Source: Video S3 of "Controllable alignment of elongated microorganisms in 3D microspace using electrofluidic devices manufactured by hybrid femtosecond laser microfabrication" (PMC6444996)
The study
The authors build metal electrodes inside closed glass microchannels and test how electric fields applied through them affect the swimming of Euglena gracilis, an elongated single-celled microorganism that swims with a flagellum.

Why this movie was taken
It belongs to the tests of two-dimensional manipulation. Live Euglena gracilis (strain Z, NIES-47) in culture medium are viewed from above by optical microscopy at room temperature, with no fluorescent marker. There is one panel. The four large black areas at the top, bottom, left and right are two pairs of opposing electrodes on the floor of a cross-shaped channel; the small elongated bodies are the cells. An alternating voltage (20 Vp-p, 0.8 MHz) is applied from the start, and the combination of energised electrodes is changed during the movie to alter the field direction. No clock, scale bar or field indicator is visible in the supplied frames; the frame interval is not stated.

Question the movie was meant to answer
How, if at all, do the orientation and swimming of the cells change when the electrode combination is switched, and how quickly?

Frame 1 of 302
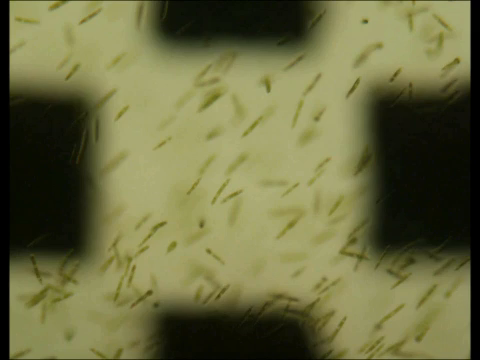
Each Euglena is a single elongated cell with a flexible pellicle built of protein strips that can slide past one another (PMC6283989). Its chloroplasts supply most of the contrast here. A beating flagellum at the front normally pulls the cell forward while it rolls about its long axis, and light sensing near the flagellar base helps it steer; the flagella are not resolved in this view. In free culture, headings would be expected to be spread over many directions.

The experiment asks whether an electric field can override that freedom. At 0.8 MHz the field reverses far too fast for a cell to follow each cycle or be dragged steadily toward one electrode. It can, however, polarise the conductive cell interior through its thin membrane, and the induced dipole should twist a rod-shaped cell toward the field axis, leaving the flagellum to supply propulsion.

The population is already ordered: most in-focus cells in the central gap lie along one diagonal, from the left–bottom corner toward the top–right corner, which suggests the present electrode combination sets a diagonal field. Order is incomplete, with some cells lying crosswise, a few appearing short or rounded, and tangled groups near the lower electrode edges. One frame cannot show swimming or which end leads, so a shared axis does not yet mean a shared direction.

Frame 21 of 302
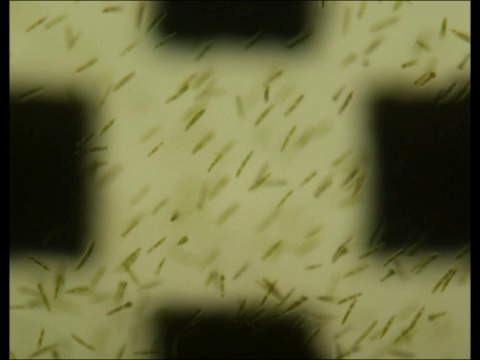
The field is holding the same diagonal axis, and the cells are falling into line with it. In the central gap, one blurred cell that lay crosswise between the side electrodes turns one way while a near-upright neighbour turns the other, and both end on the diagonal. Torque converging from both sides fits induced-dipole alignment better than coordinated steering. The upright cell turns within a few frames and the other takes about ten, perhaps because field strength or wall contact differs with depth.

Swimming now separates axis from heading. Some aligned cells advance toward the top–right corner while others move the opposite way, each along its own length, so the field sets an axis without choosing a front, and bulk flow cannot explain both. Flagella presumably still drive this motion.

One swollen-ended cell near the lower electrode stalls almost upright, and another stays crosswise, possibly stuck or sick.

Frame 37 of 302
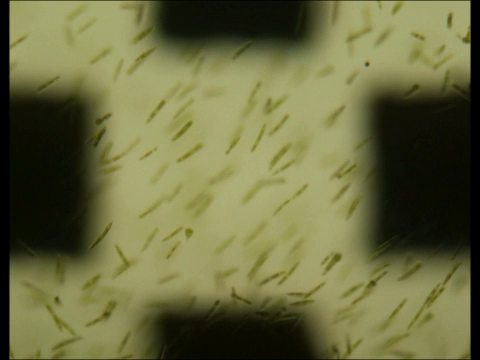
The field still sets the same diagonal axis, and the cells keep swimming within it; there is no sign yet of a switch. In the central gap, two sharply focused neighbours advance toward the top–right corner while another slides back along the same axis. Some swimmers sit slightly steeper than the rest, perhaps because the flagellar beat and body roll keep nudging cells against the electrical torque.

The exceptions are informative. The blurred crosswise cell right of centre keeps both its place and its angle as others pass, so it is probably stuck to a channel wall, where adhesion beats the torque. A rounded cell drifts only slightly; with little long axis, it offers the field almost nothing to align. Near the lower electrode, crossed cells rearrange but remain disordered, probably from crowding or contact.

Two aligned cells nearly meet end to end in the gap. Induced dipoles can attract cells into chains, but a chance encounter would look the same.

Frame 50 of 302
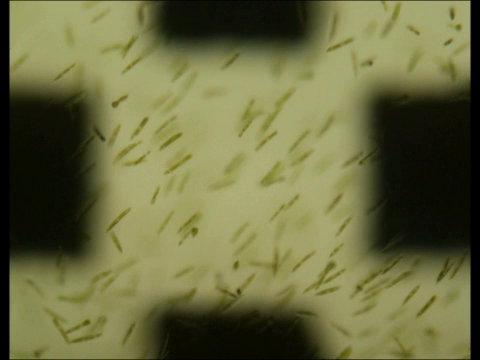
The field still holds most cells on the same diagonal, but individual cells now break away from it, so alignment is a balance of torques rather than a lock. Above the lower electrode, a well-aligned swimmer swings nearly upright within about six frames while a blurred neighbour ends up crosswise, and the two overlap as a cross. At the left electrode edge, a dark cell turns past upright onto the opposite slant. These departures go different ways while neighbours stay aligned, so they do not look like a switched field. Collision, wall contact, flagellar turning or a locally weaker field could each explain them.

The nearly end-to-end pair in the gap comes into line, then slips into a staggered position, giving little support to a stable dipole chain. The crosswise cell right of centre remains fixed as an aligned cell comes alongside, strengthening the case that it is stuck. One swollen-ended cell still travels away from the left electrode, so odd shape alone does not mean immobility.

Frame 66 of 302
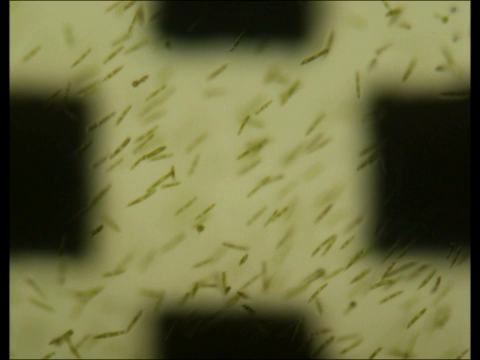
The field keeps pulling strays back, so the breakaways in the last note were at least partly reversible, but the shared axis itself begins to slip late in the interval. It eases from about 46 degrees to 40, and of the aligned cells that can be followed about half tilt shallower while few steepen. That is small, and either a changing field or drift in swimming could cause it.

The dark cell at the left electrode edge swings back from the opposite slant, through upright, and rejoins the diagonal within about ten frames. Above the lower electrode, a crosswise cell in the overlapping cluster appears to rotate to near upright, and a short, plump cell tips from near upright onto the diagonal. A modest long axis therefore still seems enough for the field to act on.

Just above these, an initially aligned cell turns through crosswise to slightly beyond, sharpening as it does so. It has probably changed depth, where flagellar steering, wall contact or a weaker local field could win.

The swollen-ended cell by the left electrode advances more than a body length, narrow end first, so its propulsion remains intact. The stuck crosswise cell stays put as its aligned companion slides away.

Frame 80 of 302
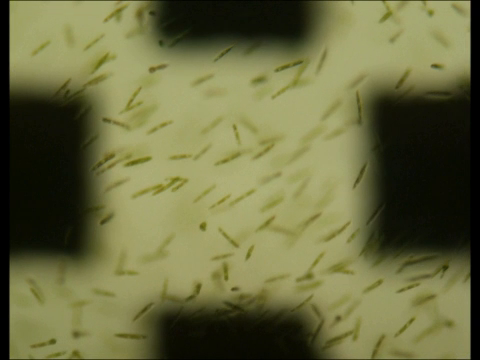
The field's favoured axis is flattening toward side-to-side, continuing the slip that began just before, so the electrode combination has probably been changed. Across the gap the shared axis shallows by about nine degrees, and by about twelve in the left half. Beside the left electrode, two neighbours turn in opposite directions onto a similarly shallow angle, which suggests a shared torque. The right half lags, and near the right electrode one cell even becomes steeper, so local field shape or cell interactions also matter.

Other turns are individual. The cell above the lower electrode swings onto the opposite slant within about five frames and stays there. One in the upper gap first nears the diagonal, then turns past upright in about seven frames, while its aligned neighbours barely rotate. Flagellar steering or weaker field at its depth could explain this.

An upright cell beside the left-hand cluster shortens almost to a dot, lengthens on the opposite slant, then flattens toward its neighbours. It probably tipped through the depth of the channel, so realignment need not stay in the image plane.

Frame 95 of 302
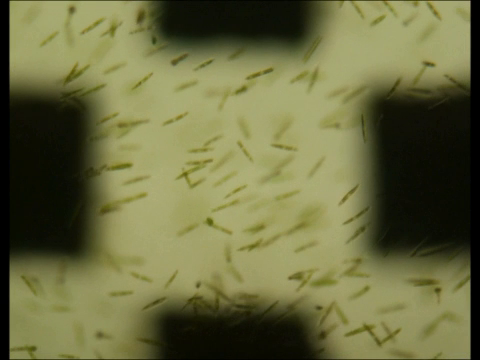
The field's preferred axis is now shallower throughout the gap, by about another ten degrees, and the right half has begun to follow the left. That makes a switch toward a side-to-side field the likeliest cause. Two mid-gap cells pivot from the diagonal to nearly crosswise, one of them slightly beyond. Beside the left electrode, a cell on the opposite slant turns through crosswise to a shallow angle within about ten frames. A steep swimmer above it flattens less. Turns from both sides indicate an aligning torque, so the field has not simply gone off.

Propulsion stays independent: on the shallow axis, one mid-gap cell advances right while another goes left.

The change is gradual and uneven. Near the right electrode, one steep cell tips closer to the diagonal, yet an upright neighbour barely turns, and a blurred cell in the upper gap swings from diagonal to steep. Curved field lines, or a weak field at some depths, could explain the unevenness.

In the central cluster, a cell pivots across its neighbours, probably through contact.

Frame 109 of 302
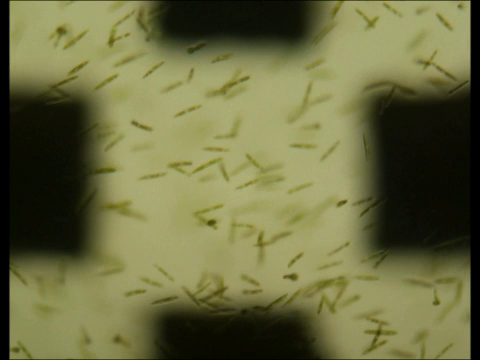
The shared axis keeps flattening even as order falls, so the cells are probably following the new side-to-side field under a weaker grip. In the left half the axis comes within a few degrees of side-to-side, while the right half remains near 20 degrees.

Strays blur that trend. Mid-gap, one diagonal cell turns through upright onto the opposite slant over about twelve frames. Lower down, another pivots from shallow to upright across a neighbour, and a third steepens to about 45 degrees. Nearby cells stay shallow, and a few upper-left swimmers keep nearer the old diagonal as they advance. Flagellar steering and contacts beating a weaker or depth-dependent torque would explain the mixture. Loss of the field alone fits poorly: in the authors' ON/OFF recording, switching off lets order fade without turning the shared axis.

Beside the right electrode, a long diagonal cell shortens almost to a dot within about five frames, probably tipping into the channel depth.

A rounded cell stays put as a swimmer slides past, so it appears neither propelled nor aligned.

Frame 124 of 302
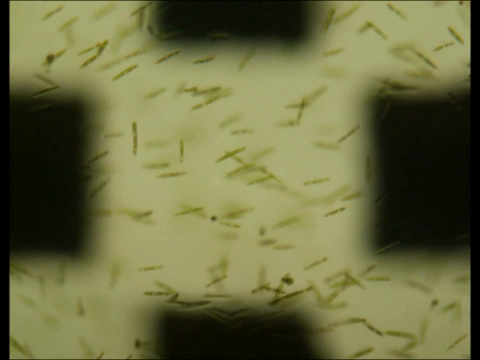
The side-to-side axis reached during the preceding turn now holds, though loosely: about half of the sharper cells lie within 20 degrees of it, roughly twice what chance would give. There is no further collective turn. In the left half of the gap, two opposite-slant cells rotate to near upright within about five frames and stay there, while shallow neighbours barely turn. Such selective, held departures could come from flagellar steering or different torque at another depth.

An aligning influence still shows in the strays. Mid-gap, a blurred upright cell swings down to the shallow axis in about seven frames, and a dark, foreshortened cell near the right electrode passes through upright, then lengthens onto that axis. Another mid-gap cell keeps turning the same way, from steep to shallow opposite slant, but shows no clear settling, so active turning remains possible.

Below, an upright cell shrinks to a faint dot, probably tipping toward the viewing axis. The "rounded" cell beside it also narrows to a small dot, so it may be an elongated cell seen nearly end-on rather than one lacking a long axis.

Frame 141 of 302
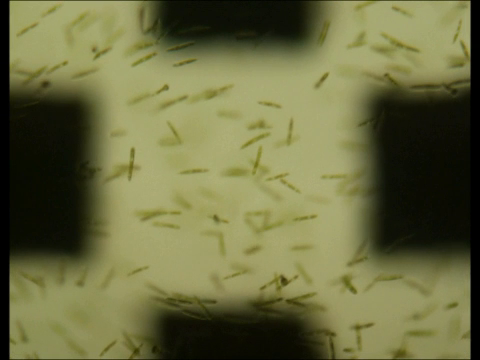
The side-to-side field still holds a shallow majority, but order dips as a minority turns and swims near-upright. In the central cluster, a cell pivots from about 30 degrees to almost upright within about six frames, while the sharply focused cell just above it keeps its slant. Such a selective turn fits flagellar steering or contact better than a new field axis acting on all cells.

The near-upright cells are not merely tumbling: beside the left electrode, one advances about a body length downward, while its upright neighbour moves upward and leans onto the opposite slant. Shallow cells likewise move both left and right. Propulsion persists on both axes, with the electrical torque probably weak or depth-dependent.

The faint dot in the lower gap appears to lengthen onto the opposite slant, supporting tipping through the channel depth. The darker dot nearby stays put as a shallow cell reaches it, as an end-on or inactive cell would.

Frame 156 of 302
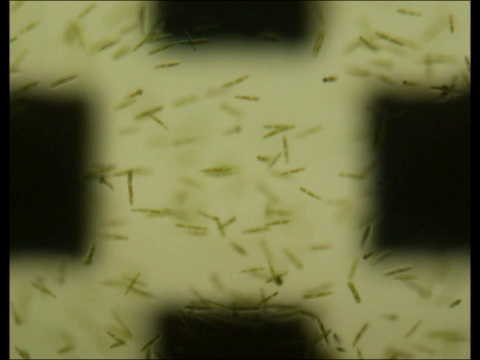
The side-to-side field keeps drawing back some strays while others leave, so order stays low. The central-cluster cell that had pivoted upright now rotates back and reaches crosswise within about 12 frames, while its upright neighbour barely turns. An aligning torque would draw it back in this way. Below it, however, a blurred cell leaves the shallow axis, passing through crosswise onto the opposite slant. Near the left end of the lower electrode, another steepens within about five frames and then holds. Such mixed turns fit flagellar steering or contact competing with a weak or depth-dependent torque.

Swimming also persists on both axes: the upright cell beside the left electrode keeps advancing downward, while a crosswise mid-gap cell moves right.

Near the right electrode, a diagonal cell swings crosswise, shrinks to a dot and begins to lengthen again, probably tipping through the channel depth. The dark mid-gap dot also appears to lengthen and turn, though overlap makes its identity uncertain, so it was probably a cell seen end-on.

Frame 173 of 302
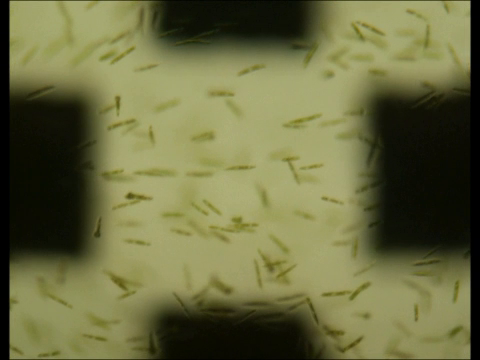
The side-to-side axis persists and order partly recovers, with no common swing away from it. Some strays return: the upright swimmer beside the left electrode stops its downward run and rotates nearly crosswise over about 15 frames. A swollen-ended neighbour reaches and overlaps it during the turn, so contact may contribute as well as electrical torque.

Other turns disagree. In the upper-left gap, a shallow cell swings upright within about eight frames, then holds. Beside the lower electrode's right corner, a steep opposite-slant cell passes through crosswise onto the original diagonal. Two central-cluster cells converge from opposite sides onto the opposite slant, while shallow swimmers just above barely rotate, so contact, flow or locally curved field lines seem likelier than a new field direction.

Those shallow swimmers form a nearly end-to-end row. At least two had overlapped and then slid apart, so the row need not reflect dipole attraction.

The foreshortened cell near the right electrode shrinks to a dot and blurs, so its earlier lengthening did not last.

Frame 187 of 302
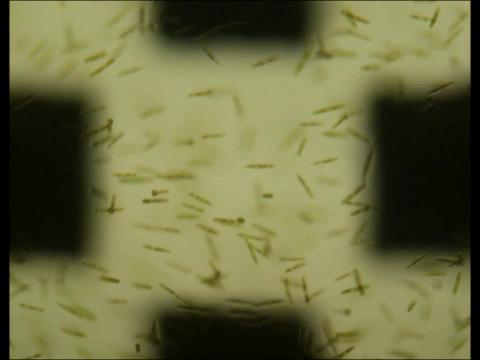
An aligning torque still acts in the left half of the gap, possibly along curved field lines. Several opposite-slant cells flatten: one near the lower electrode's left corner goes from about 45 to 15 degrees within ten frames, a blurred one beside it comes down from near upright, and a central pair also rotates shallower. Above them, swimmers keep the original slant. Slants that differ above and below the left electrode's level fit field lines spreading from it toward the right, so cells need not share one exact axis to be obeying the same side-to-side field.

Exceptions persist. A blurred central cell steepens, and one beyond the lower electrode's right corner turns past upright. A mid-gap cell shrinks from a slant to a dot, then begins lengthening crosswise, probably tipping through depth.

The end-to-end row breaks up as its leading cell advances right and two others overlap, further weakening dipole chaining. The dark swollen-ended body near the left electrode separates into two cells.

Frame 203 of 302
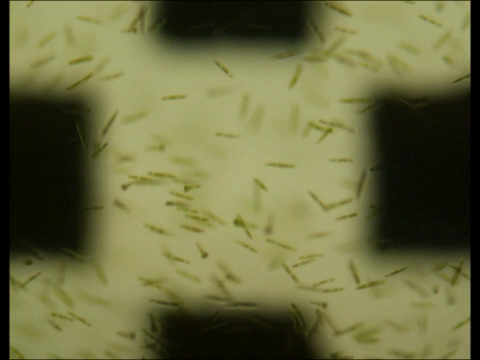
The cells make a small but shared turn past side-to-side, probably the start of another field change. The common axis moves by about ten degrees onto the opposite slant, and of the near-axis cells that can be followed, eight turn that way and one turns against it. Near the right electrode, two cells with the original slant flatten by roughly 10 to 15 degrees, while two mid-gap swimmers pass just through crosswise onto a slight opposite slant. The swollen-ended cell beside the left electrode also swings from upright to shallow over most of the interval. So small a turn could still come from slow drift or flow.

Depth may matter: three blurred cells in the upper gap stand near upright, one having turned there from a slant, so torque may be weaker away from the focal plane. Two sharper cells at the left electrode steepen too, so depth is not the whole explanation.

The end-on mid-gap cell lengthens within three frames onto the opposite slant, then swings near upright and partly back. A rounded body stays put as an elongated cell slides away from it, so it is probably inactive or end-on.

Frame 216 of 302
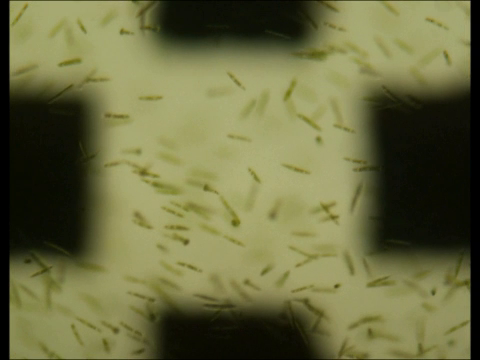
The aligning axis appears to be moving further onto the opposite slant, now in several parts of the gap at once. Three sharply focused crosswise swimmers, two mid-gap and one near the right electrode, each rotate the same way by about 7 to 10 degrees, and much of the left-hand cluster tilts with them. Beside the left electrode, a steep cell also turns that way, from about 60 degrees to crosswise, mostly in the last seven frames. This strengthens the last note's hint of a changing field, perhaps a switch beginning, but rotating flow could also turn cells in one sense.

Propulsion remains independent: the two mid-gap swimmers advance right while a crosswise cell above moves left.

Individual turns continue. One mid-gap cell swings upright and returns to the opposite slant within about nine frames, and another, above the lower electrode, shortens and lengthens on the steep original slant, probably tipping through depth. The rounded body stays put as an elongated cell slides across it.

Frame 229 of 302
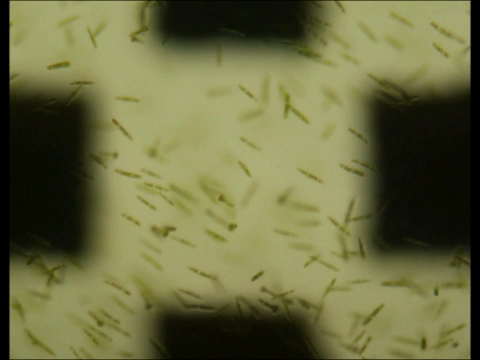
The field axis has most likely been switched again: the cells are collectively falling into line with the opposite diagonal, from the top-left corner toward the bottom-right. Crosswise swimmers mid-gap and beside the right electrode steepen to roughly 25 to 40 degrees, and the left-hand cluster tilts the same way. Cells already near that diagonal barely rotate, while a steep original-slant cell in the upper gap turns the other way, to upright. That convergence fits an induced-dipole torque and weakens the rotating-flow alternative I raised.

The response is graded. One cell beside the left electrode makes most of its 40-degree turn within four frames, others turn steadily throughout, and a leftward swimmer above it tilts only slightly. Blurred mid-gap cells and several beyond the lower electrode's right corner keep other angles, probably where torque is weaker or contact intervenes.

Propulsion still chooses its own direction: mid-gap swimmers advance toward the bottom-right corner as a nearby aligned cell moves up-left.

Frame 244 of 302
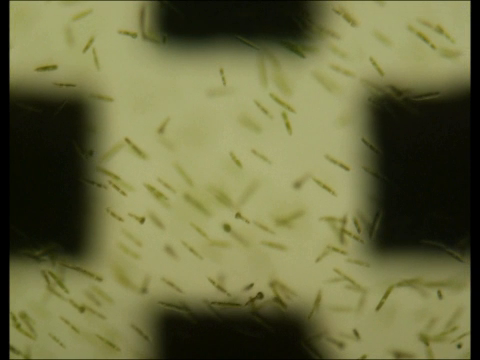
The new diagonal is now well established: in the central gap most in-focus cells, and several blurred ones, lie roughly 30 to 45 degrees along the top-left to bottom-right axis. The collective turn that began near frame 200 is nearing completion, with the shared axis at about 38 degrees and the left-hand cluster's last steepening small and steady.

The torque also corrects deviations. A mid-gap cell swings nearly upright, then returns to the slant within about three frames, and an upright upper-gap cell tips toward the axis after slipping clear of a crossing neighbour. A blurred cell below them turns through crosswise onto it, so the field does reach beyond the focal plane.

Two swollen-ended cells travel in opposite senses along this axis, each narrow end first, so heading still belongs to the cell. One emerges from the tangled left-hand clump as that breaks apart.

A blurred mid-gap cell keeps its old slant and position, and is probably stuck. Disorder persists beyond the lower electrode's right corner, where field geometry or crowding may differ.

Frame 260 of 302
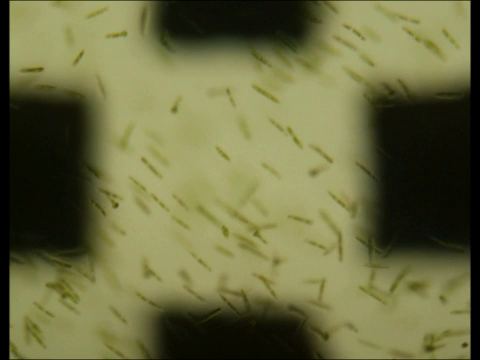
The switched field is now mostly holding the cells rather than turning them: most in-focus swimmers in the central gap keep the new diagonal at roughly 40 to 50 degrees, and the shared axis makes only its last few degrees of steepening. Counted from its start near frame 200, the collective turn covered most of its range in about 40 frames and has slowed as it nears the diagonal. An induced-dipole torque should weaken in this way as a cell approaches the field axis.

Flagella presumably still set the heading. Two overlapped cells in the left half of the gap slide apart along the axis, one up-left and one down-right, until they lie end to end. That chain-like arrangement arose by swimming past each other, not by dipole attraction.

Some stragglers are still turning. A blurred cell near the left electrode rotates from a shallow old slant to nearly upright, mostly in the last eight frames, perhaps on its way to the new axis. The stuck old-slant cell does not move, the rounded body beside it lengthens slightly in place, and crossed or upright cells persist beyond the lower electrode's right corner.

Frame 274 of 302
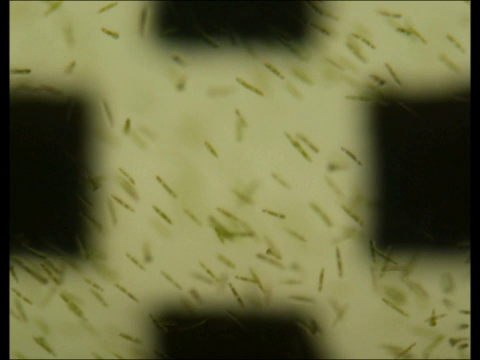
The switched field still holds most in-focus swimmers on the new diagonal without further collective rotation, and it continues to recruit some stragglers. Between the upper and left electrodes, one cell turns from slightly old-slant, through crosswise, to about 25 degrees on the new slant, mostly late in the interval. The tangle below the left electrode also loosens, leaving more cells along the diagonal.

The torque remains beatable. Beside the left electrode, a blurred cell swings from the diagonal to upright within about five frames, then only partly returns. The earlier straggler above it stays upright, sharpening and shortening as if tipped through depth, so it has not reached the new axis as I suggested. Two near-upright cells toward the right electrode also persist.

Heading remains the cell's own: one end-to-end neighbour slides up-left until it overlaps its partner, again unlike a stable dipole chain. The stuck old-slant cell stays put as an aligned cell crosses it, while mid-gap contact gathers several blurred cells into a clump.

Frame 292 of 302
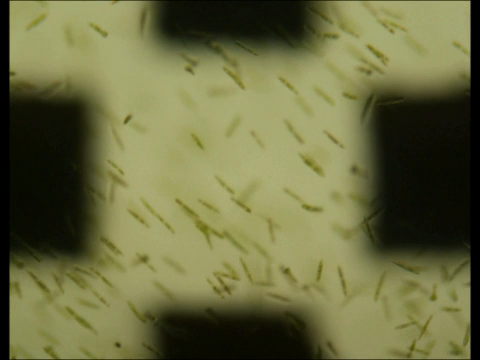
The switched field still holds most in-focus cells on the new diagonal, with no further collective turn or sign of another switch. In the upper gap, one aligned swimmer moves up-left and another down-right, so heading remains free along the imposed axis.

The torque probably still restores cells here. The mid-gap clump loosens, and blurred cells emerge from it along the diagonal. A shallow cell just above steepens from about 20 to 35 degrees. Below, a blurred cell turns past upright onto the old slant, then comes back through upright within about nine frames.

Yet one swimmer near the right electrode steepens slightly, then swings to nearly crosswise within about nine frames while sharpening. It has probably changed depth, with flagellar steering or wall contact overcoming the torque. The straggler near the left electrode tips back onto the old slant. Two near-upright cells above the lower electrode's right side pass in opposite directions, so their misalignment is not due to immobility.

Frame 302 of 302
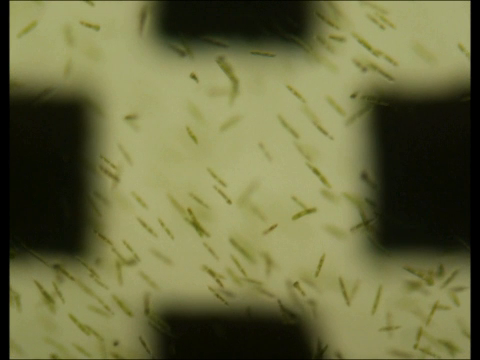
The switched field holds to the end: most in-focus cells still lie on the new diagonal, and some shallower mid-gap swimmers steepen by about 10 degrees. The torque probably still works on misaligned cells. Above the lower electrode, a zigzag cluster loosens into more parallel diagonal cells, a blurred old-slant cell in the upper gap flattens by roughly 25 degrees, and the straggler near the left electrode turns to crosswise.

Two escapes oppose this. The swimmer near the right electrode passes through crosswise onto a shallow old slant within about five frames. A blurred upright mid-gap cell sharpens, then swings to about 35 degrees on the old slant at a similar pace. Both sharpened around their turns, so a depth change or wall contact probably let flagellar steering win.

Overall, the movie supports a field that sets an axis, imperfectly, while each cell keeps its own propulsion and heading. The population turned twice, from the first diagonal to near side-to-side over about 50 frames and then on to the opposite diagonal over about 40, with a slow tail.

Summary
Each Euglena provides its own thrust, presumably from its flagellum, while the alternating field probably polarises the cell and twists its long axis. The movie shows three axis settings. From the start to about frame 58, most cells lay on the left-bottom to top-right diagonal, near 47 degrees, and strays often returned to it. From about frame 58 to 110 the shared axis flattened toward side-to-side, first in the left half of the gap. It then stayed near side-to-side until about frame 197, with much looser order and many individual escapes. From about frame 197 to 236 it turned on to the top-left to bottom-right diagonal, settling near 45 degrees by frame 260 and holding to frame 302. Aligned cells swam both ways along every axis. Blurred cells and those near the lower electrode aligned less well, and a few seemed stuck, so the torque probably competes with steering, contact and adhesion.

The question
Switching reorients the cells without choosing their heading. Compare the first diagonal (frame 1), the side-to-side majority (frame 156) and the opposite diagonal (frames 244 and 302). The loose middle period is not simply loss of the field: misaligned cells that could be followed turned toward the axis about four times as often as away from it. In the authors' field-off movie, turns toward and away from any chosen axis were about equal. Tracked cells swam at similar speeds, about 1.1 pixels per frame, on all three axes and during the turns, in similar numbers each way.

The first collective turn took about 50 frames and the second about 40, with a slow tail, although single cells completed most of a turn in as few as four. The switch times are inferred from the cells. The authors' ON/OFF movie implies roughly 15 frames per second; if this movie shares that rate, each turn took about 3 seconds. The frames cannot show the field direction, but the authors' legend equates it with the cells' alignment angle, 45 degrees at the start.

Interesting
First, escaping cells often sharpened, blurred or shortened to dots, so they were probably changing depth or tipping. In the first and last settings blurred cells lay near the shared axis less often than sharp ones. Torque may weaken above the floor electrodes. I am moderately sure, though wall contact could do the same, and blur makes angles harder to measure. Three-dimensional tracking combined with a field model would test it.

Second, the population turned slowly here, yet in the authors' ON/OFF movie, at the same voltage and 0.5 MHz, random cells aligned within about 15 frames. The four-electrode field may be weaker, or the combination may have been changed in steps. My confidence is low to moderate. A recorded voltage trace, with immobilised-flagella cells as a passive comparison, would separate these.

Third, swollen-ended cells still swam narrow end first and aligned. They could be showing euglenoid shape change, made by sliding pellicle strips (PMC6283989), or stress from culture or the field. I am sure of the movement but not the cause. Counting such cells with the field on and off, and following them afterwards for recovery, would help.

